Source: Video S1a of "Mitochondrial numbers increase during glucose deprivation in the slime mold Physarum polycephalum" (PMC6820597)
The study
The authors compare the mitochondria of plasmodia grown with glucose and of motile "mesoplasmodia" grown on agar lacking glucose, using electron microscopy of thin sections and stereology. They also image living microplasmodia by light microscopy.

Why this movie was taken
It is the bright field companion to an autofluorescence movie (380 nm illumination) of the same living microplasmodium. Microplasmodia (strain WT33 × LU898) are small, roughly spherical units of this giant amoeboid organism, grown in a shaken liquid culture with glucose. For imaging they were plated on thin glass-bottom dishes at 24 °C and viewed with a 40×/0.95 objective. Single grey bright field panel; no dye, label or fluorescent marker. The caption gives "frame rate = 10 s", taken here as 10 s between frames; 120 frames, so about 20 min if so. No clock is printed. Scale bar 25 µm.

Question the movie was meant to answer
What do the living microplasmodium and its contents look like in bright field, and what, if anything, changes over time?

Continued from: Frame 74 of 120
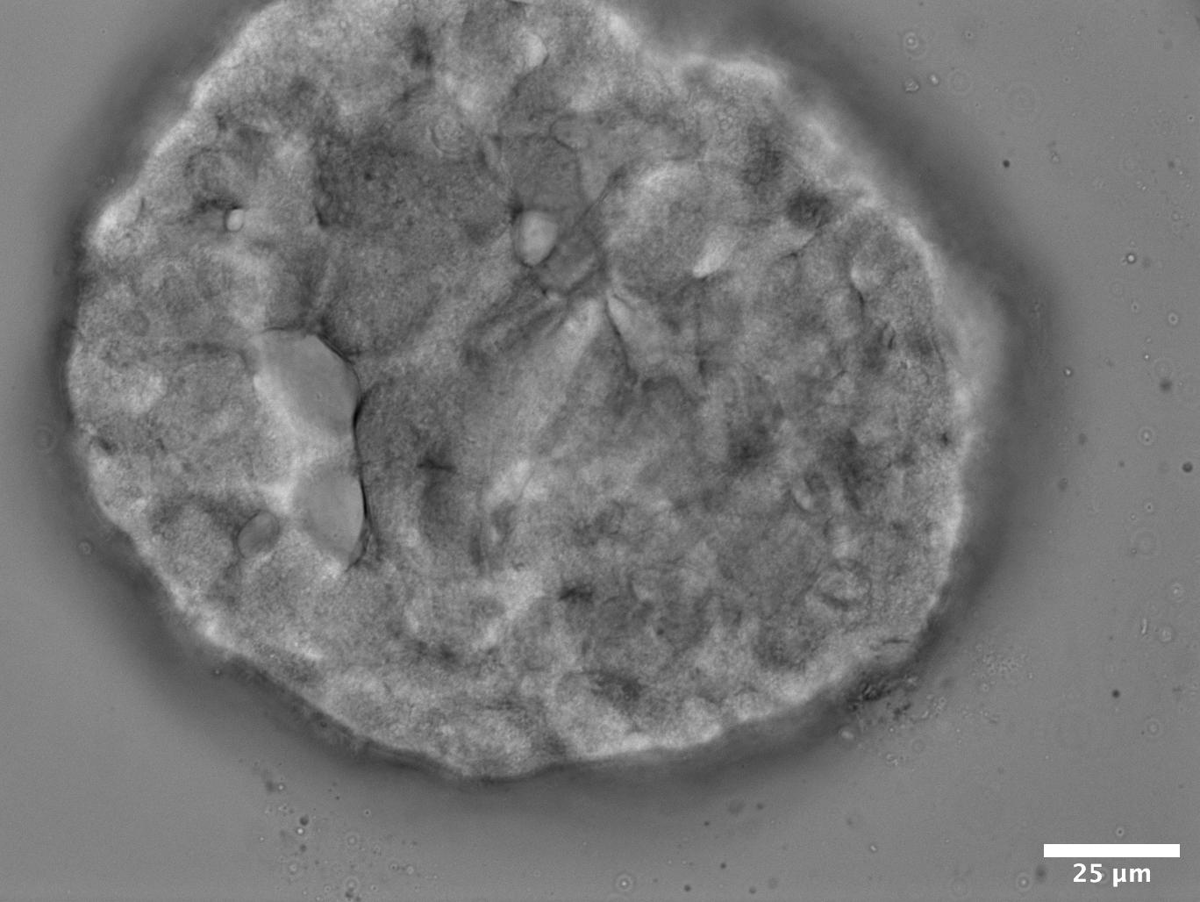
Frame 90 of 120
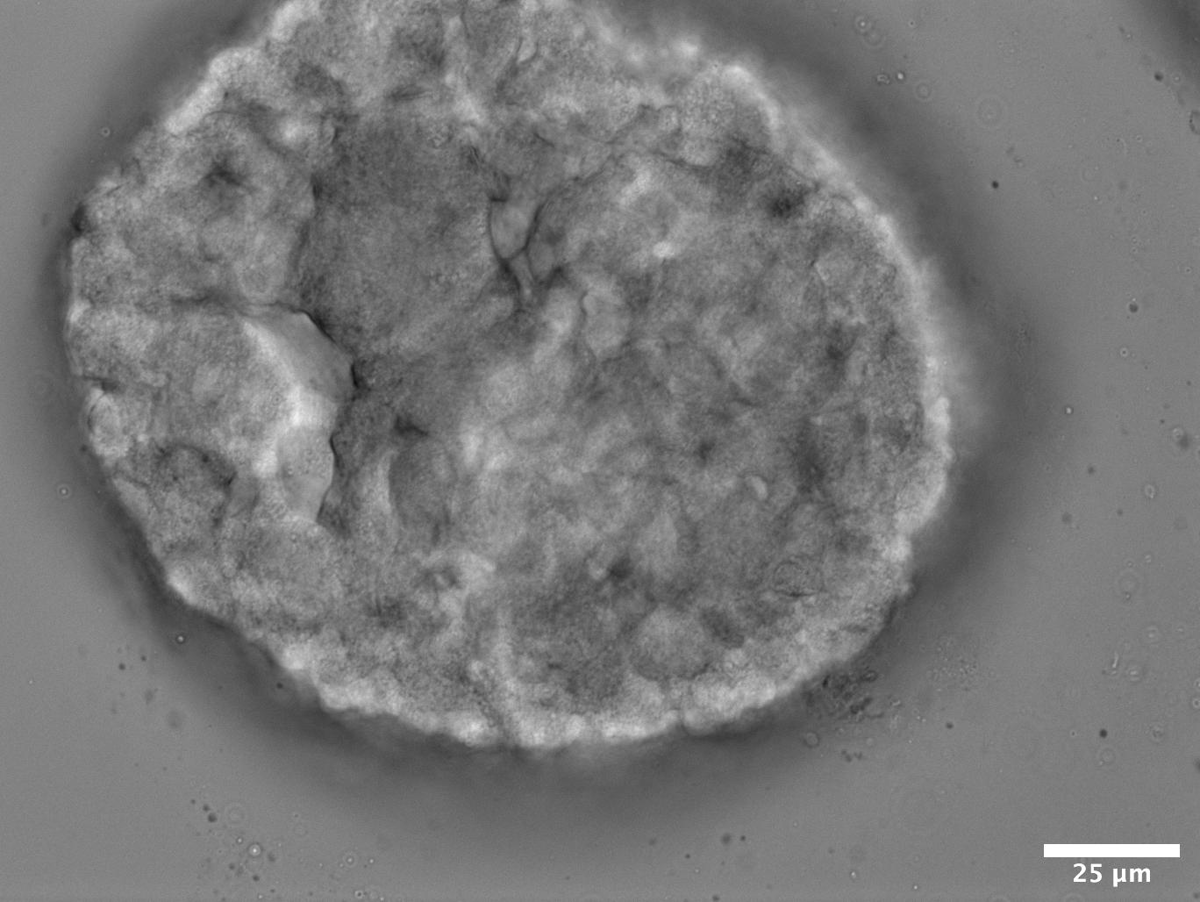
The microplasmodium keeps its breathing rhythm, but its advance toward the smooth-space side has nearly stalled. One full cycle passes: the cell widens from about 163 to 172 µm over some 50 s, peaking 110 s after the previous swelling, then narrows to about 161 µm within 40 s and begins to refill. The swelling is about half as large as the first ones, so the cortex now yields less, or the cell flattens less. Scallops sharpen during narrowing, as expected if cortical actomyosin is tightening.

From trough to trough, the flank beside the smooth space holds its place, while the opposite flank draws in about 5 µm and the lower margin rises roughly 4 µm. Debris beyond the opposite flank shifts the other way from that lower margin, so uniform field drift is not the cause. This weakens my suggestion of continuing enlargement.

The lower compartment follows the rhythm: it is slim with a buckled wall, then full and smooth at the cell's widest, then slim and buckled again. Surrounding cytoplasm probably squeezes it passively. Small granules within its outline could be suspended in fluid or lie above it.

The neighbouring vacuole-like body fades and the central star of clefts is lost. Emptying or closure is possible, but tilt or refocusing could equally explain both.

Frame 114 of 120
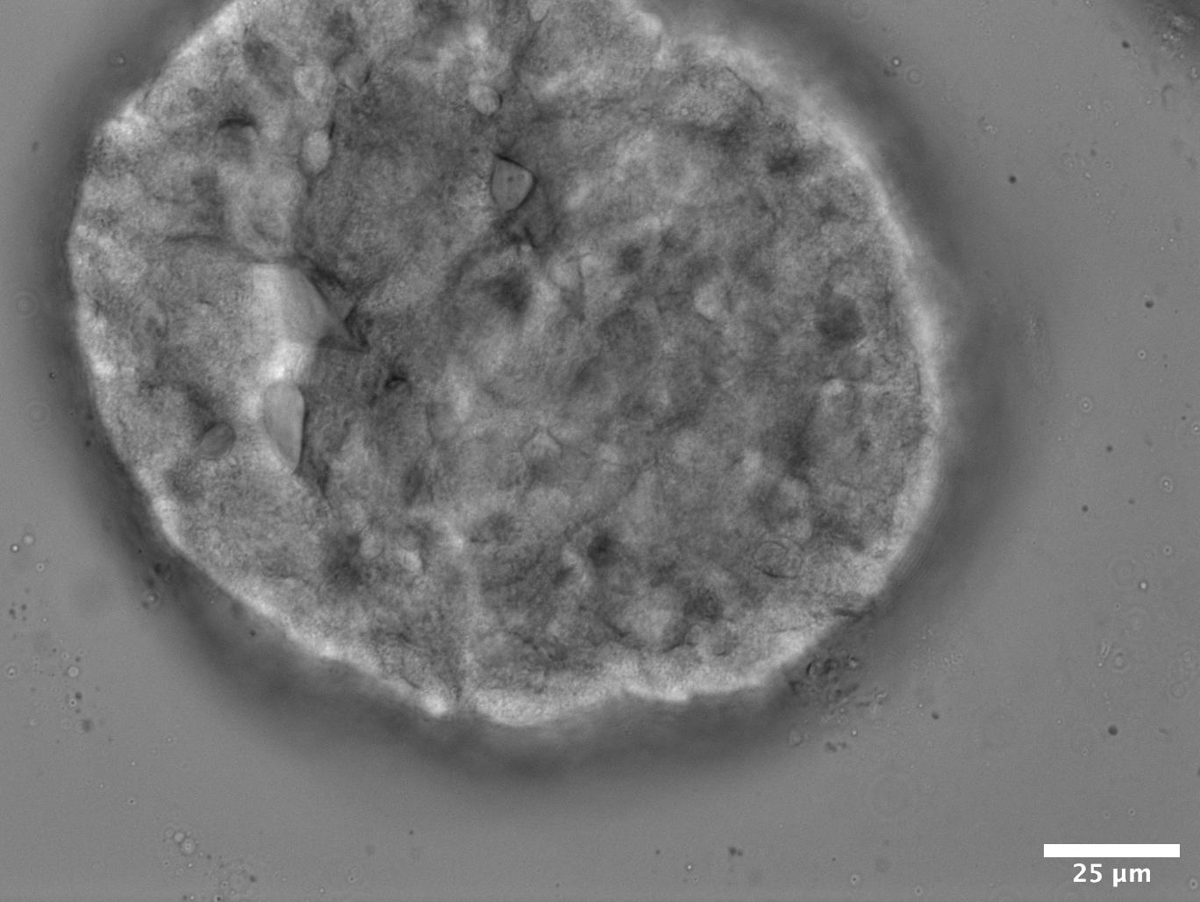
The microplasmodium keeps breathing while remaining compact, with no front or vein after about 240 s. Two swellings peak 110 s apart, so the rhythm is steady. The second cycle is strongly asymmetric: the cell is widest at about 168 µm, narrows by some 7% within about 20 s, stays narrow for around 40 s, then widens to about 161 µm. Probably the actomyosin cortex tightens quickly, holds tension, then yields as endoplasm flows back, though no stream is resolved.

The lower compartment is a full oval at the widest phase and is slim and tapered after the contraction, again supporting passive squeezing. A small vacuole-like body lies where one had faded and persists throughout the cycle, so that fading need not have meant permanent emptying. Where lobes meet centrally, a narrow cleft has become a sharply edged triangular space, probably an opened infolding.

The contents turn by about 3–4° while shifting some 7–9 µm upward: structures beside the smooth space rise 9–12 µm, those toward the opposite flank only 2–6 µm, and the lower margin's furrow moves toward the smooth-space flank. Debris below and beyond the opposite flank moves upward by only 2–5 µm, so the field does not shift as a whole. Slow rolling or sliding fits this as well as crawling does.

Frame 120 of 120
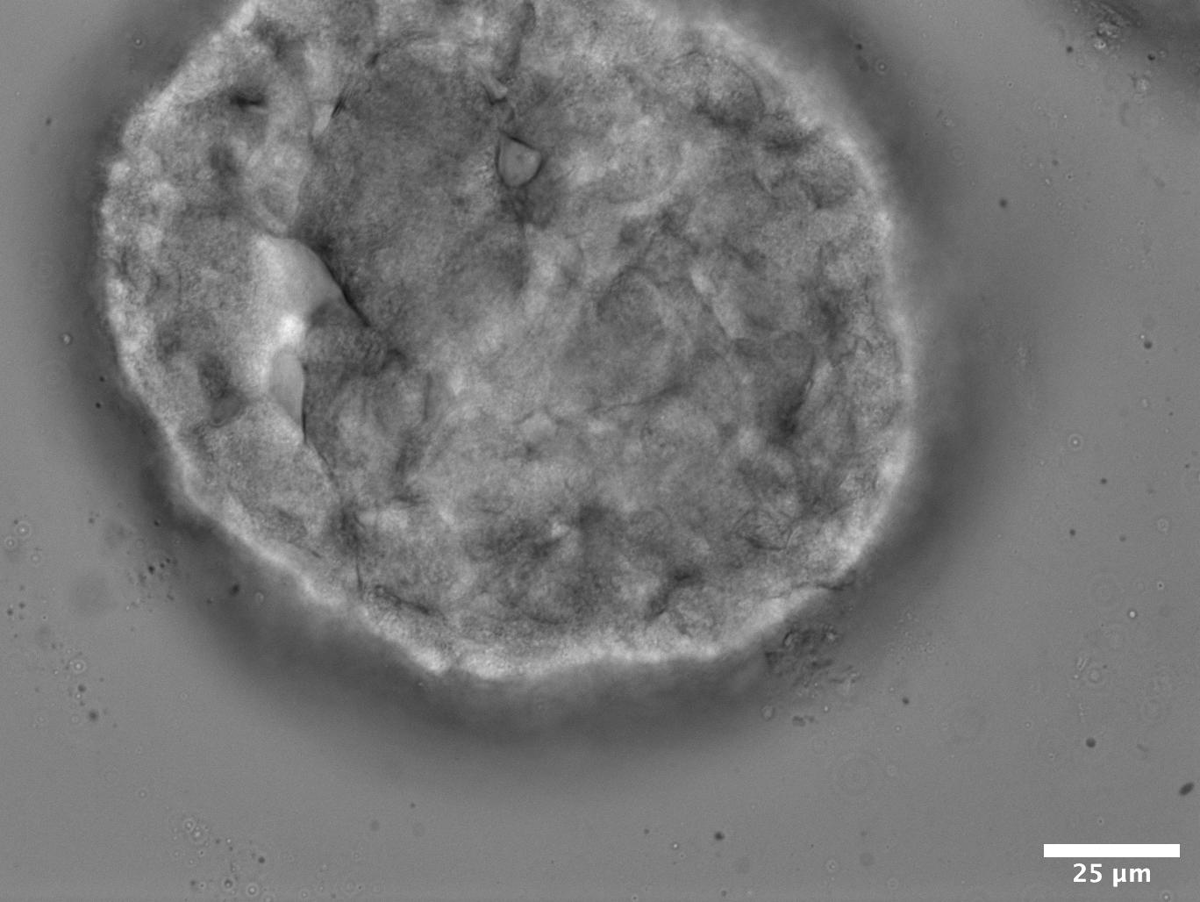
The microplasmodium ends the recording in another strong contraction. It first widens for about 20 s, from 161 to about 165 µm, peaking roughly 110 s after the previous swelling, so the rhythm continues to the end. It then narrows by about 7% in the next 20 s and by 8–9% after 40 s, ending near 150 µm, its narrowest of the recording. The lower margin withdraws some 12 µm and becomes more scalloped. This repeats the fast contraction seen earlier, as expected if cortical actomyosin tightens quickly; the recording stops too soon to show how long the tension is held. Contents probably shift upward or into thickness, so volume loss need not follow.

The lower compartment is again full at the widest phase and slim after contraction. The small body beside it stretches along a cleft running toward the margin, then almost disappears into it as the adjoining granular lobe gains a sharp outline. That makes a local widening of an infolding likelier than the vacuole I suggested, although focus could contribute. The triangular space persists.

After about 20 min, the cell contracts vigorously, but no migrating front or vein has appeared.

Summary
A microplasmodium is one multinucleate cell. Known Physarum work shows that a calcium-regulated actomyosin cortex, powered by ATP, rhythmically squeezes fluid endoplasm. Here the movement passes through three modes. In the first 2 min the cell swells by about 8%, contracts by about 10%, then expands on one flank and later the other. From about 2.5 to 8 min it rocks: both flanks swing together by 5–12 µm roughly every 50 s while the width hardly changes. At about 8 min it switches to whole-cell breathing: the visible outline gains about 20% within 30 s, and seven swellings follow at intervals of 100–115 s, the later ones about half as large. By 5 min granular lobes have grown and merged and nearby clefts have been lost. The smooth space changes shape but persists. The cell rises slowly, shifts about 15 µm toward the smooth-space side by 12 min, and later turns by a few degrees. It ends compact and contracted, its visible margins displaced about 13–24 µm. Debris follows only in part, and true crawling remains unproven.

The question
The movie answers partly. Frame 1 shows a compact, granular, lobed body about 155 by 130 µm, with internal clefts and a smooth space. Frames 3–11 show regional swelling and contraction. Frames 15–48 show rocking, with internal reorganisation lasting from frame 31. Frames 49–120 show breathing, with peaks near frames 51, 61, 72, 83, 94, 105 and 116. The autofluorescence companion shows the same rocking and breathing. No front, vein or lysis appears in the visible part; the top leaves the field from about 8 min. Single mitochondria, nuclei and cytoplasmic streams are unresolved, so the frames say nothing about mitochondrial form. Focus, tilt and rotation limit the reading of internal changes.

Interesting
1. Rocking near 50 s gives way to breathing near 110 s. Opposite cortical regions may first alternate and then synchronise, with a period about twice as long. A mesoplasmodium in other work showed flow periods of 0.57 and 1.14 min (PMC6478327). Breathing is also asymmetric: in each of the seven cycles the fastest narrowing exceeds the fastest widening. I am confident of the shape changes, less so of their cause. Calcium imaging with an F-actin reporter, cell height measurements and myosin inhibition would test it.

2. The smooth space persists for 20 min, stays dark in the autofluorescence companion, and its lower compartment fills and slims with the breathing rhythm. It therefore probably lacks autofluorescent cytoplasm, but could be a deep membrane infolding or a squeezed vacuole. I lean weakly toward an infolding for the larger space and am undecided about the compartment. A membrane-impermeant fluid dye with confocal stacks would distinguish them, since only an open infolding should fill promptly.

3. The cell pulses vigorously yet forms no migrating front. In other work, Physarum droplets do not migrate during their first hours (PMC4057197), and mesoplasmodia leave a plated patch about 3 hours after plating (PMC6478327). So 20 min may simply be too short, or adhesion and sustained polarity may be lacking. Longer recordings on glass and agar, with and without glucose, plus traction measurements and fixed fiducial beads, would separate crawling from passive motion.

